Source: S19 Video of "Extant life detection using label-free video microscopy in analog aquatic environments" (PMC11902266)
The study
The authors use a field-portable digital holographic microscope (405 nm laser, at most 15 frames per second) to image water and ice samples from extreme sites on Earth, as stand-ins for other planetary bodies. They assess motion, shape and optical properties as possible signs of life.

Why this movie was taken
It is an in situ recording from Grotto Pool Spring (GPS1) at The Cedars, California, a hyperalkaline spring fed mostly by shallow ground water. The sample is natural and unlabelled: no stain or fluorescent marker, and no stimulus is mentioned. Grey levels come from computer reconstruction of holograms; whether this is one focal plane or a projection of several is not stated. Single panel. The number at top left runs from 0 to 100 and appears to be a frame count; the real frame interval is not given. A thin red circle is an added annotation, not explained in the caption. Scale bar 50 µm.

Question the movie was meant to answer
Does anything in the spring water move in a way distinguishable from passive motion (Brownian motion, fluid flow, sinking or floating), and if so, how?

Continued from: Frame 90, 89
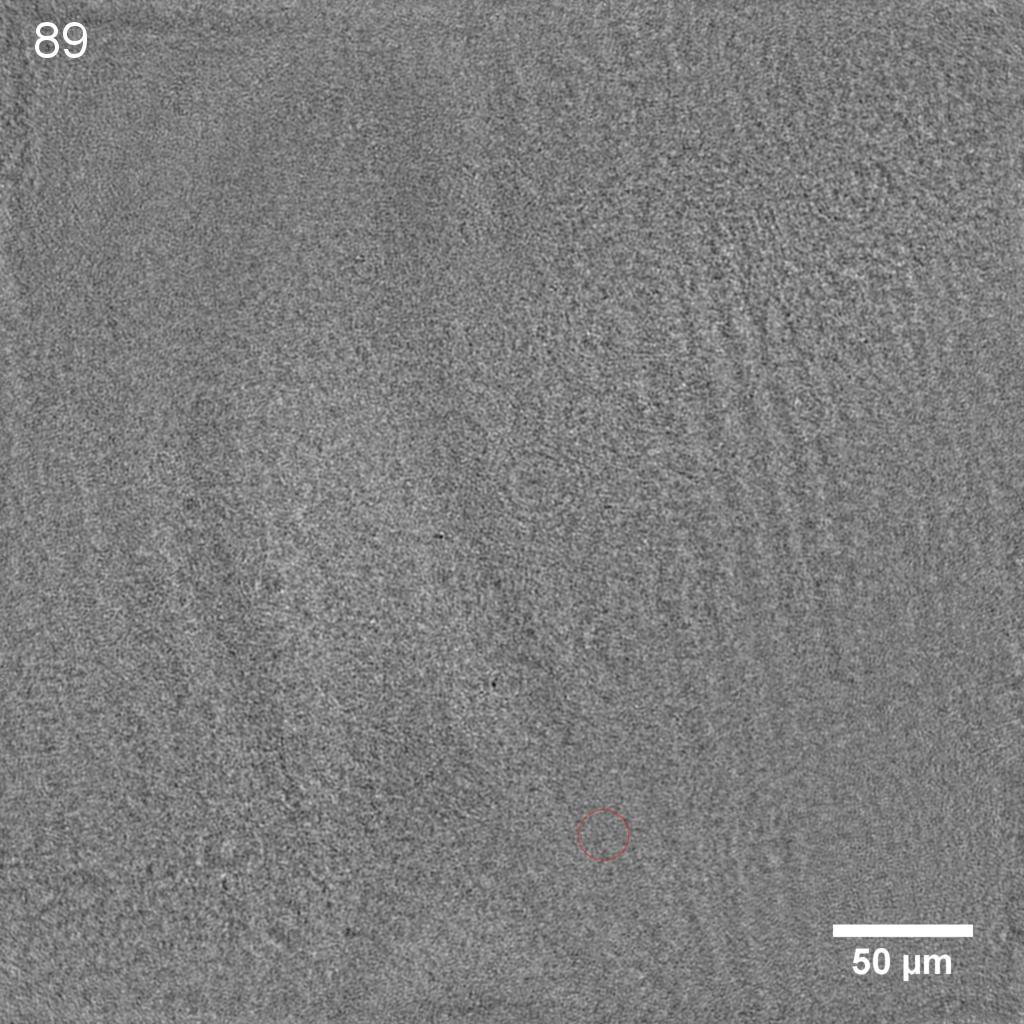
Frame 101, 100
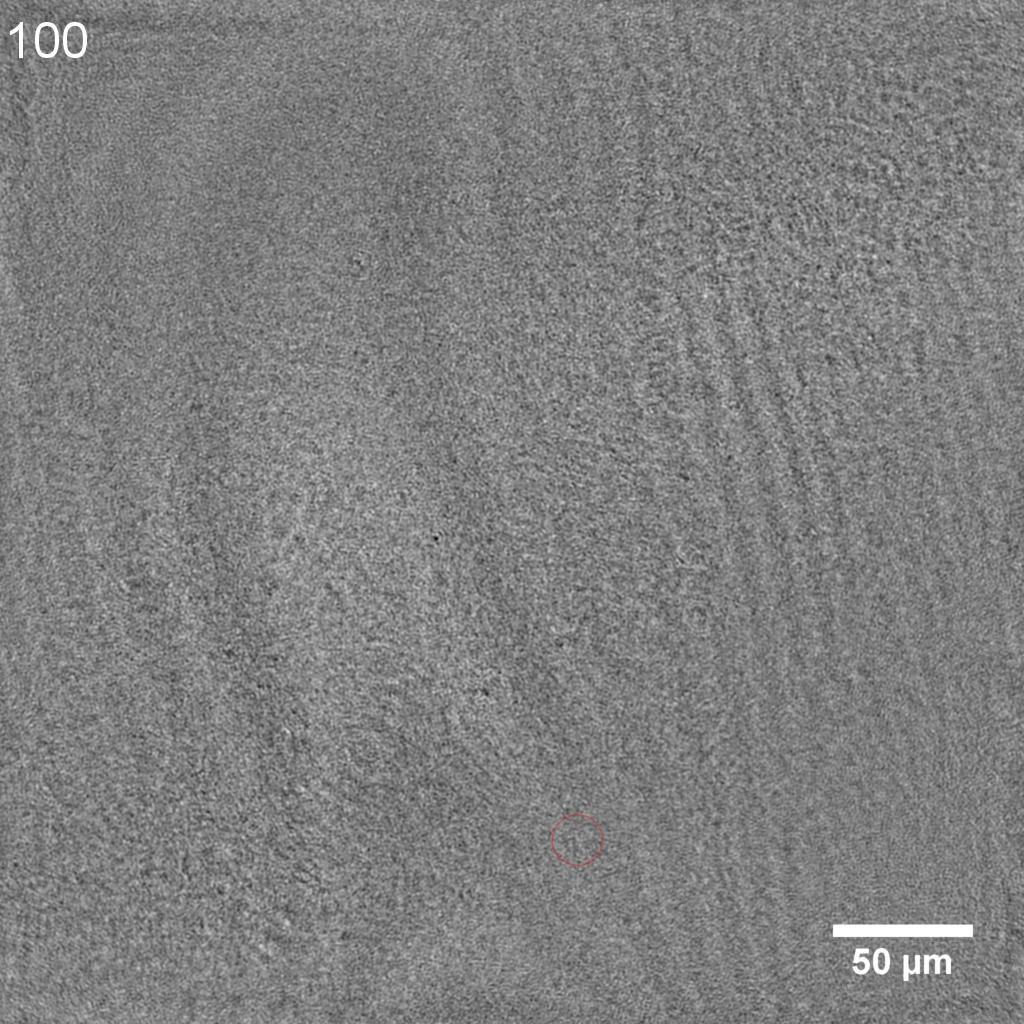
The probable swimmer is marked as making another broad U-turn in the same rotational sense as the loop before it, so it ends the recording still being steered one way. The circle runs at about 2 µm per count until count 92, turns sharply there, moves at about 2.3 µm per count until 97, turns again and finishes near 1.5. Its heading changes by nearly 200°, and it covers about 21 µm of path for a gain of only about 10 µm. With the preceding loop, this makes more than one full rotation in a constant sense. That fits curved swimming near a surface or along a helix better than random reorientation, though a local eddy could do the same.

Two compact particles each shift only about 1.5 µm, without the turn, as expected of weak drift.

Across the recording, the strongest sign of active motility is the early half, where a dark body 1 to 2 µm wide makes runs, slows, nearly reverses and runs again. In the later half the body is not detectable, so the reversal, loop and U-turn rest on the track alone. The swimmer is probably bacterial; its species, flagella and energy source remain unknown.

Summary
A serpentinizing spring supports few cells, and in other work they live on scarce electron acceptors in water with few protons to drive flagella. One object here behaves like a swimming cell, probably a bacterium. Until about count 43 its body can be followed as a faint dark spot 1 to 2 µm wide. It runs about 26 µm by count 13, brakes and nearly reverses around counts 16 to 20, runs again at about 2 µm per count with a bend near 32, and slows and curves at 40 to 43. After that the path rests on the annotated circle: a fast leg at 47 to 50, a sharp turn at 50, a reversal at 59, a return until 75, then looping and a U-turn in one rotational sense until 100.

The circle is about 62 µm from its start by count 50, but gains only about 10 µm net afterwards despite roughly 88 µm of path. Such a cell would be spending an ion gradient on thrust that it repeatedly redirects. *Serpentinimonas* from these springs, which swims with a single polar flagellum [PMC8513617], is one candidate, but nothing here identifies the species. Two untracked particles only drift, in nearly parallel directions in the second half.

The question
Probably yes. One object moves under its own power, as far as a flat view can tell. The best evidence is the first half, where a visible body runs at about 2 µm per count, nearly stops, leaves about 150° from its approach and regains its speed, while the compact particle shifts only 1 to 3 µm per interval. The reversal at 59 and the later loops are weaker evidence, because no body is detectable there although one of the earlier contrast would be, and because the circle is drawn in straight legs between marked points. Two other particles shift about 6 to 8 µm from 50 to 100, as a weak shared current would produce, and the object's net shift in that half resembles this drift. The unknown frame interval and unmeasured flow at the object's depth leave some doubt.

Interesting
1. The tracked object changes from travelling to local looping after about count 50, soon after its body fades. A cell might have swum out of focus and begun circling near a wall, or the annotator might have lost it. I am moderately sure of the fading and unsure of its cause. In a companion recording from another Cedars spring, a marked microbe alternates between a compact spot and a faint ring, as focus changes would produce. Refocusing the original holograms through depth would test it.

2. From about count 75 the track turns through more than one full rotation in a single sense, unlike the run and near-reversal before. Bacteria near a surface circle this way, but a helical path or an eddy could do the same. Confidence is low. Three-dimensional tracking relative to the chamber wall, with known frame timing, would separate these, and changing sodium or calcium would test which ion powers the motor.

3. The compact central particle repeatedly changes outline and contrast while drifting. It could be a tumbling non-motile cell or a mineral grain. Focus changes make this very uncertain. DNA staining, refractive index measurement or Raman spectroscopy would decide.

